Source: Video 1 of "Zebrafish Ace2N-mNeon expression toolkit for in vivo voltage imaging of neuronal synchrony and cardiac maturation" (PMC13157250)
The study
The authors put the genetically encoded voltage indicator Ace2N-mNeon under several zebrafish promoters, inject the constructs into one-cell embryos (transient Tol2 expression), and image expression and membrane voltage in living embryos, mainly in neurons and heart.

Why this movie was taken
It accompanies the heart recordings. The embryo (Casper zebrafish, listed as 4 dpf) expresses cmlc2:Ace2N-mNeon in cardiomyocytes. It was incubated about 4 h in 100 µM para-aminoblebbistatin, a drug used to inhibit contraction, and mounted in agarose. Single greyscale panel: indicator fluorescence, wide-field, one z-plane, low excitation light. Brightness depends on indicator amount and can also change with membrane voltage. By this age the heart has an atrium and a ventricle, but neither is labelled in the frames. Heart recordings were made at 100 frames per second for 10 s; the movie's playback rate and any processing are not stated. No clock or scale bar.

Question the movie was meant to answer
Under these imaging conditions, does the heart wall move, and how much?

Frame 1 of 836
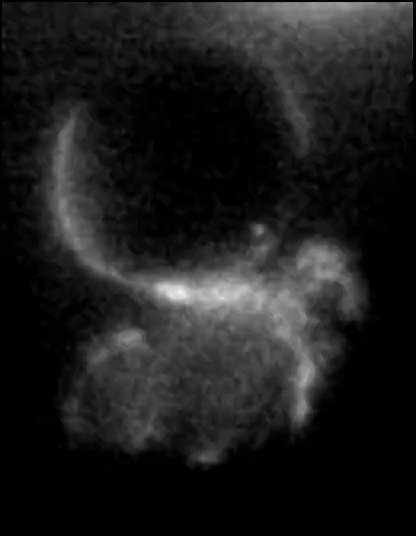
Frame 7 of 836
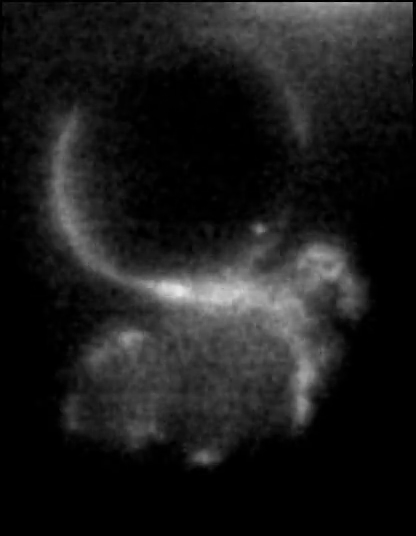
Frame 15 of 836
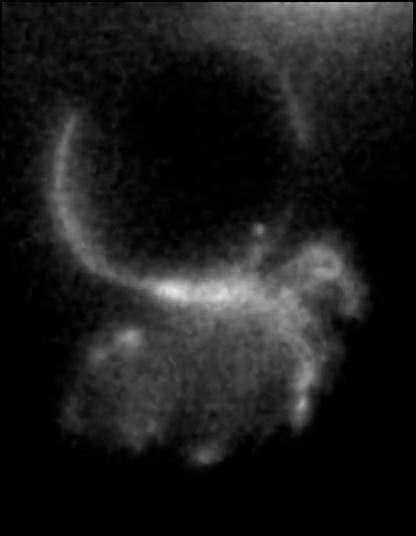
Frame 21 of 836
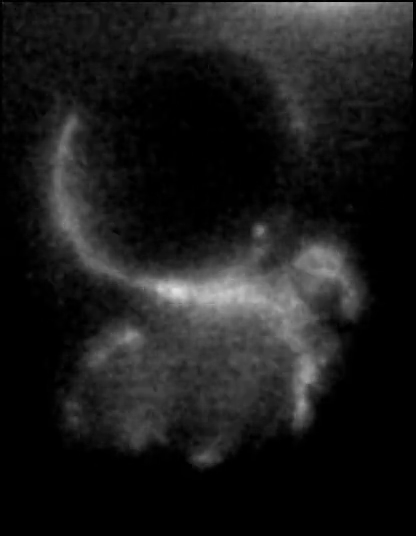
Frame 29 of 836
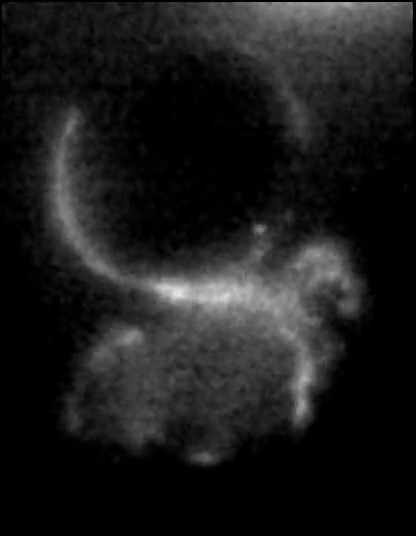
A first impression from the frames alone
The ventricular signal is a short dip followed by a brightening, at a time when a long plateau should keep it dim. The frame-by-frame notes measure a ventricular dimming of only about five frames, then a rise to about 3% above the mean and a slow decline. The early frames fit this: the ventricle is near its brightest around frame 7, several frames after the previous dip would have ended if the 29-frame rhythm already held. Zebrafish ventricular action potentials have a long plateau, so Ace2N-mNeon should stay dim through much of this period. One guess is that residual force, too weak to move the outline, thickens or tilts the wall and brightens it with the delay of a calcium-driven contraction, which would hide the plateau. Other possibilities are a truly shortened action potential (drug, temperature or altered currents), overlap with out-of-focus atrium, or detrending and video compression. If hidden mechanics is the cause, a heart that looks still is not yet still enough for waveform analysis.

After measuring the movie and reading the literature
Residual heartbeat may hide a voltage plateau
In one drug-stilled fish heart the ventricle's voltage signal dims only briefly and then over-brightens in all 28 beats, and the heart still shrinks about 0.35% per beat, but that measured movement accounts for only about a third of the brightening, so the cause is not settled.

The ventricle of this drug-stilled heart does what the first reader said. Folded at its 29-frame rhythm, it shows a flat diastolic level, a dip of about five frames, a rise peaking about ten frames later, and a slow return. All 28 complete beats show the dip (-2.9 +/- 0.3%) and the brightening above the pre-dip level (+3.6 +/- 0.2%). The atrial wall returns flat with no overshoot, which argues against filtering, compression, detrending and atrial glow.

The cause is not settled. The decisive controls, a voltage-insensitive fluorophore or a tnnt2a-deficient heart, do not exist here, and one focal plane cannot show out-of-plane motion.

What is seen: the ventricular pattern shrinks 0.35% after the dip in 28 of 28 beats and the outflow-side knob shifts half a pixel; brightness-only simulations do not mimic this. Video 4, by appearance the same heart regaining contraction under blue light, links the two quantities. As strain swing rises from 1.4 to 4.7% over 21 beats, the late brightening climbs from -3.6 to +7.2%. The seven least-contracting beats stay dim after the dip, as a plateau should; the 14 stronger ones over-brighten. With time trends removed, a pooled slope of about -2% brightness per 1% scale remains (r -0.69, CI -2.42 to -1.14). Zero-motion extrapolation gives a dim phase of about 150 ms.

What speaks against applying this to Video 1: its 0.35% strain buys only about 1% of the 3.6% brightening, and pure in-plane shrinkage at most 0.7%. Those seven dim Video 4 beats contract four to six times more than Video 1 yet lack the lobe. Detrended, lobe versus swing falls to r 0.26, and the relation vanishes or reverses late in the cycle. Beat-wise coupling in Video 1 is too noisy to test. The movies differ in focus and in light, and intense light might alter the action potential. A truly short action potential with an after-hyperpolarisation stays open, although zebrafish ventricle normally has a plateau and the dip and lobe maps correspond weakly.

The paper plots this waveform in Fig. 5(e), inverted, and its caption blames low-frequency wiggles on residual motion; the passages read do not discuss the missing plateau or undershoot. That motion corrupts repolarisation and spares the upstroke is established. New here are the measured strain and the same-heart calibration, from one fish. Practical message for this recording: chamber order and timing can be read; ventricular duration and after-potential should not be without a motion reference.

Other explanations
1. Truly short action potential with an after-hyperpolarisation (about 0.25). For: chamber-wide lobe, total flux rises, measured motion too small by about 3-fold, early Video 4 beats do not match. Against: zebrafish ventricle normally has a long plateau and no ventricular diastolic depolarisation (review PMC3429032); 7/21 beats in what looks like the same heart show a long dim phase; dip and lobe maps are only weakly anti-correlated across split beats (-0.11/-0.14, reliabilities 0.41/0.41), where one waveform at one gain predicts strongly negative. Intense blue light in Video 4 could itself change the action potential, which would weaken that comparison; untested.
2. Out-of-focus atrium (about 0.03): atrial wall is flat during the lobe.
3. Compression, detrending or filtering (about 0.03): atrium lacks the overshoot; Fig. 5(e) has the same shape.
4. Other optical or indicator effects such as blood absorption, pH or slow kinetics (about 0.14): indicator kinetics should also affect the atrium; the rest untested.

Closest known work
Nearest: PMC10952556 (opened), review of optical mapping of contracting hearts: motion distorts baseline and repolarisation, spares the upstroke, and even minimal motion matters at small dF/F. Same principle; its examples are dyes in isolated mammalian hearts. Left as new: the measured residual strain under para-aminoblebbistatin in one larval heart with a GEVI, and use of blue-light drug inactivation in what looks like the same heart as a brightness-strain calibration. Others opened: PMC8901740, ratiometric ASAP3-R3 corrects motion that inverts single-channel signals in cardiomyocytes; PMC7264405, rabbit hearts with tracking and ratiometry, very little residual contractile motion under blebbistatin; PMC11118826, para-aminoblebbistatin or tnnt2a MO in larvae, calcium not voltage; PMC4161048, voltage/calcium at 102 hpf under blebbistatin, figures not viewable; PMC10969970, larval voltage and APD80 under amino-blebbistatin; PMC3429032, zebrafish ventricular plateau. Passages were read, not every full text.

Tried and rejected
Shuffled-period null failed (NaN); replaced by per-beat tests. Temporal filter artefact and atrial bleed-through: rejected by the flat atrium. In-plane redistribution as sole cause: rejected. Growth of the lobe during Video 1: none (r 0.04). Beat-wise coupling in Video 1: uninformative. My first statement that the Video 4 slope holds at 12 of 13 phases was driven partly by a time trend: detrended, 10 of 12 phases retested keep a clearly negative slope, weak at several, one is zero and one is positive. Half-height outline tracking: too noisy at most angles. Videos 2 and 3 as controls: unusable.

